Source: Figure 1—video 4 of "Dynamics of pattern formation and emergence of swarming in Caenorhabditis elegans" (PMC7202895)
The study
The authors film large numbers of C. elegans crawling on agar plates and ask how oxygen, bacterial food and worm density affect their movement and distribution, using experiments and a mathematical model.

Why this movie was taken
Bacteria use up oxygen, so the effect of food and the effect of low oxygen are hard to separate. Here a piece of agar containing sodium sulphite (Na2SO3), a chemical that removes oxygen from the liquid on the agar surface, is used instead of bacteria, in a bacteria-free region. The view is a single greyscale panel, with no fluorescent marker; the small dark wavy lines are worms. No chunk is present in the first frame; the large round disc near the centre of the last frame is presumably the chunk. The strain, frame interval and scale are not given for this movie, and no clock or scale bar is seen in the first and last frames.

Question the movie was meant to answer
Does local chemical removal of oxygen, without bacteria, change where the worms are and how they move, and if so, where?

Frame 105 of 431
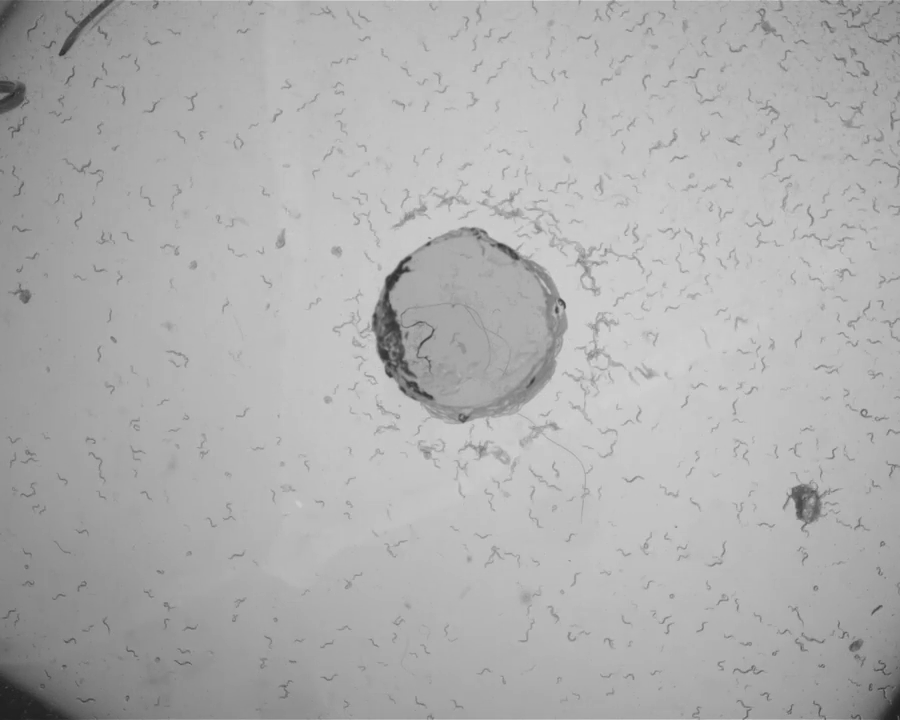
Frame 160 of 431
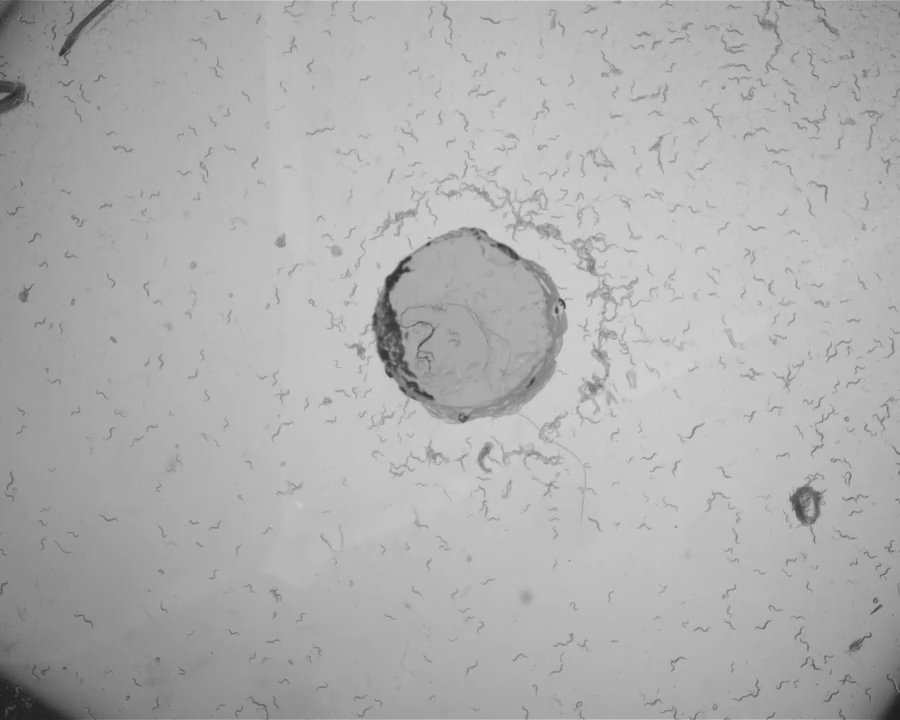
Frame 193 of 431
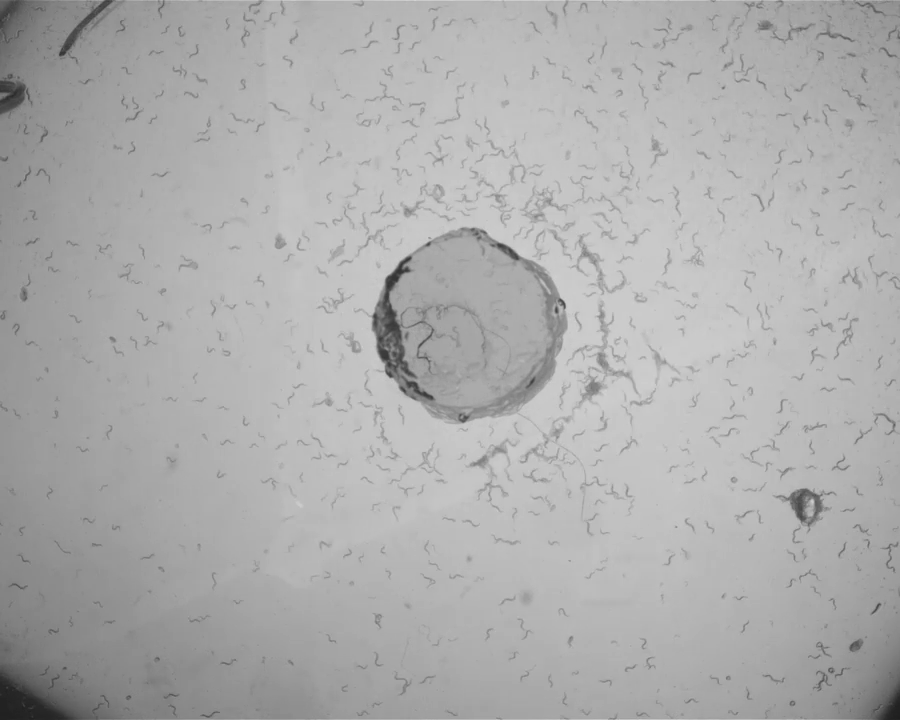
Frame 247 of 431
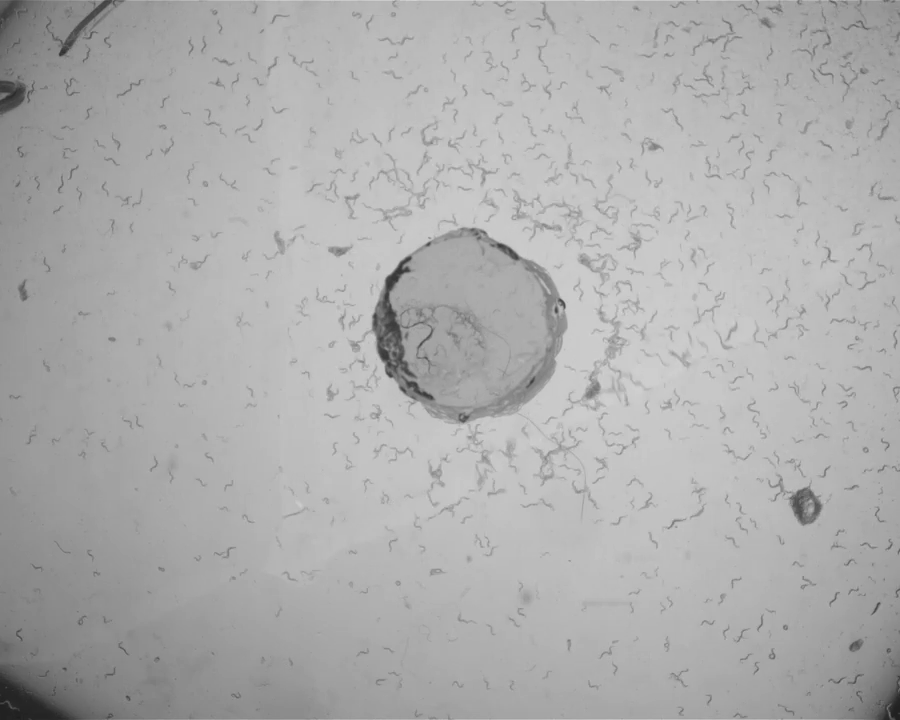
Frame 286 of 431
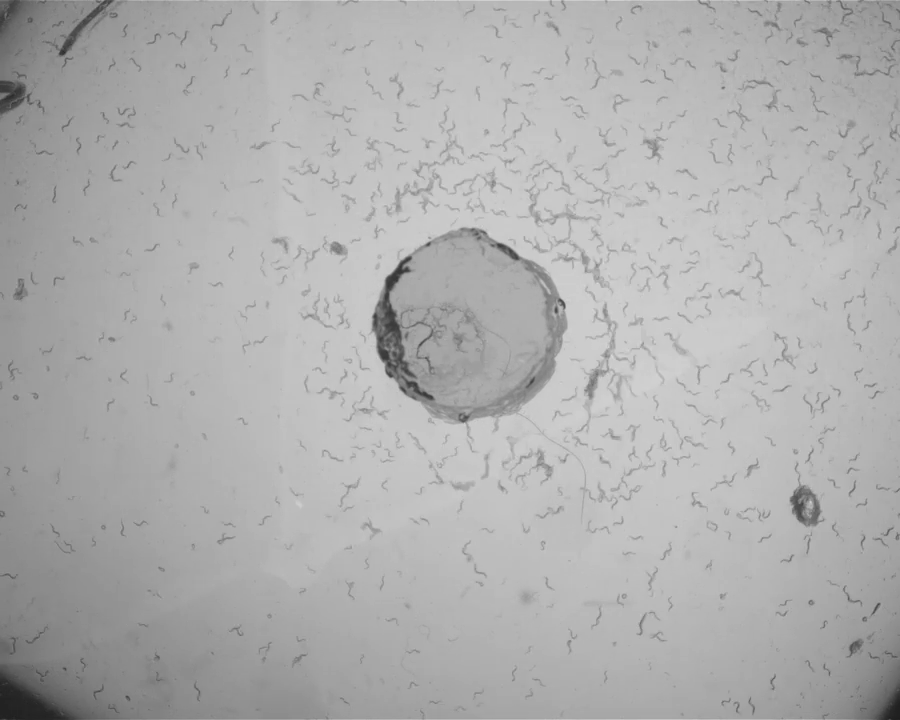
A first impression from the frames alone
Clumps dissolve and re-form at the same few places along the ring. Seen in the sampled frames: a dark cluster on the upper crowded-side flank occupies nearly the same spot at 105–136, is less distinct in several later frames, and is there again at about 222, 246–283 and 320–332. Below the chunk, one cluster keeps its place from about 111 to 197. Another, beside the groove, keeps its place from about 271 to 383, with a remnant at 394. Inference: a uniform ring of randomly colliding worms should clump at varying angles. Fixed sites suggest dents, moisture, left-behind cues, or local oxygen minima set by the chunk's irregular rim. The notes treated most of these knots as transient, so this 'place memory' is unexplained.

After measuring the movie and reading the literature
Worm knots loosen and re-tighten in place
Knots of worms around an oxygen-removing agar piece keep their places by loosening and tightening again while some worms remain; in this one film, spots that had truly emptied (0 of 40 correlated events) did not grow a new knot.

The decisive test of place memory, turning the chunk or using a second plate, cannot be run on one film, and my first conclusion, that clumps simply never leave, did not survive better tests.

Clumps do keep their places. The image does not drift, and the upper-flank knot is a single track from frame 88 to 310, moving by about 4 px, then again 320-366. Between those tracks a knot or branching node stays visible, and a peak can be followed without a missing frame. The groove clump behaves alike. The clump below the chunk is one episode, 82-233, with only weak later returns. So at two of the reader's three sites the apparent disappearance is loosening; at the third there is no real re-forming.

Across the ring, however, spots where a knot loosened were re-clumped more often than comparable spots: 58 of 173 against 7%, and 47 of 116 against 20% when controls had similar leftover worms. A cruder early test had said the opposite and is discarded. When a spot really emptied, none of 40 events re-clumped, though controls did so in only 1%, so that zero is weak. These events are overlapping positions on about ten arcs. One arc near 59 degrees supplies much of the return at intermediate emptiness; a loose network is seen there between its episodes.

The best account is that leftover worms seed the next tightening, so place is remembered by the clump itself. That is an inference: individuals were not followed, and what binds them was not tested. It does not explain all of the matched excess, so a weak site preference stays open. Visible plate marks are absent at the main sites. One pre-existing dust speck did hold a clump, so debris can pin. A ragged rim is unlikely to matter, since another chunk's depletion front was nearly circular after chunk removal.

Meanwhile clump number fell from about nine to four, and one clump rounded into a living ball lasting to the end. In the one comparable film, knots along a glass edge also held their places.

The paper reports aggregation at the chunk and shows two stills with a partial ring, without following clumps. Ding et al. describe stationary clusters with worms entering and leaving on food, and Sugi et al. off-food networks. What is left as new is a modest count on one plate.

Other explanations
(1) Fixed site preference from unseen cues or moisture (~12%): for, the excess after matching and the 59 deg arc; against, no return after true emptying. Deciding tests, rotating the chunk and a second plate, cannot be run here. (2) Plate marks or dents (~8%): no visible mark at the upper, groove and 59 deg sites (SD 0.43-0.47 vs 1.57 surround) or below the chunk (0.72); only marks with optical contrast would show, and a pale band passes near the lower sites. In favour: 1 dust speck, at (337,249), present from the start, holds a clump from ~237; I counted no other specks. (3) Oxygen minima from the ragged rim (~3%): a different ragged chunk gave a near-circular front (radius 189, IQR 186-191, and 194, IQR 191-200 px, after chunk removal). At frames 55 and 62, with the chunk on, the front fit was poor (IQR 136-168) and says nothing. (4) Drift, duplicates or splices (<2%): checks.

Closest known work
Nearest: PMC6522220, Ding et al. 2019 (opened, passages): npr-1 clusters on food largely stay stable with worms entering and exiting, and stay in place before swarming; it notes a cluster dispersing and re-forming ELSEWHERE. Same: stationary clusters. Left as new: the count of loosening and re-tightening off food at a chemical oxygen sink, one plate. PMC6379388, Sugi et al. 2019 (opened, passages): dense off-food networks, remodelling in ~100 s, held by surface tension; no oxygen sink. PMC13252393, 2026 preprint (opened, passages): off-food network, later pattern 'not a memory'; no chunk. PMC7202895 (opened, source): ring aggregation, no per-site analysis.

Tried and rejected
Wrong chunk centre in a check, corrected in a check. Coarse sector test dropped for few, unmatched controls. Its synthetic blinking check caught 3 of 4 dissolutions but was run on that detector only. Pair null counts threshold dips as dissolution. Tests in checks were tried over several thresholds, delays and control sets with no correction; at a delay of 40 frames the excess is marginal (34/105 vs 10%, CI 0.01-0.44; without the 40-71 deg arc 14/69 vs 10%, CI -0.02-0.23). The lower-right ball was excluded from checks. No scale, clock, strain or replicate.

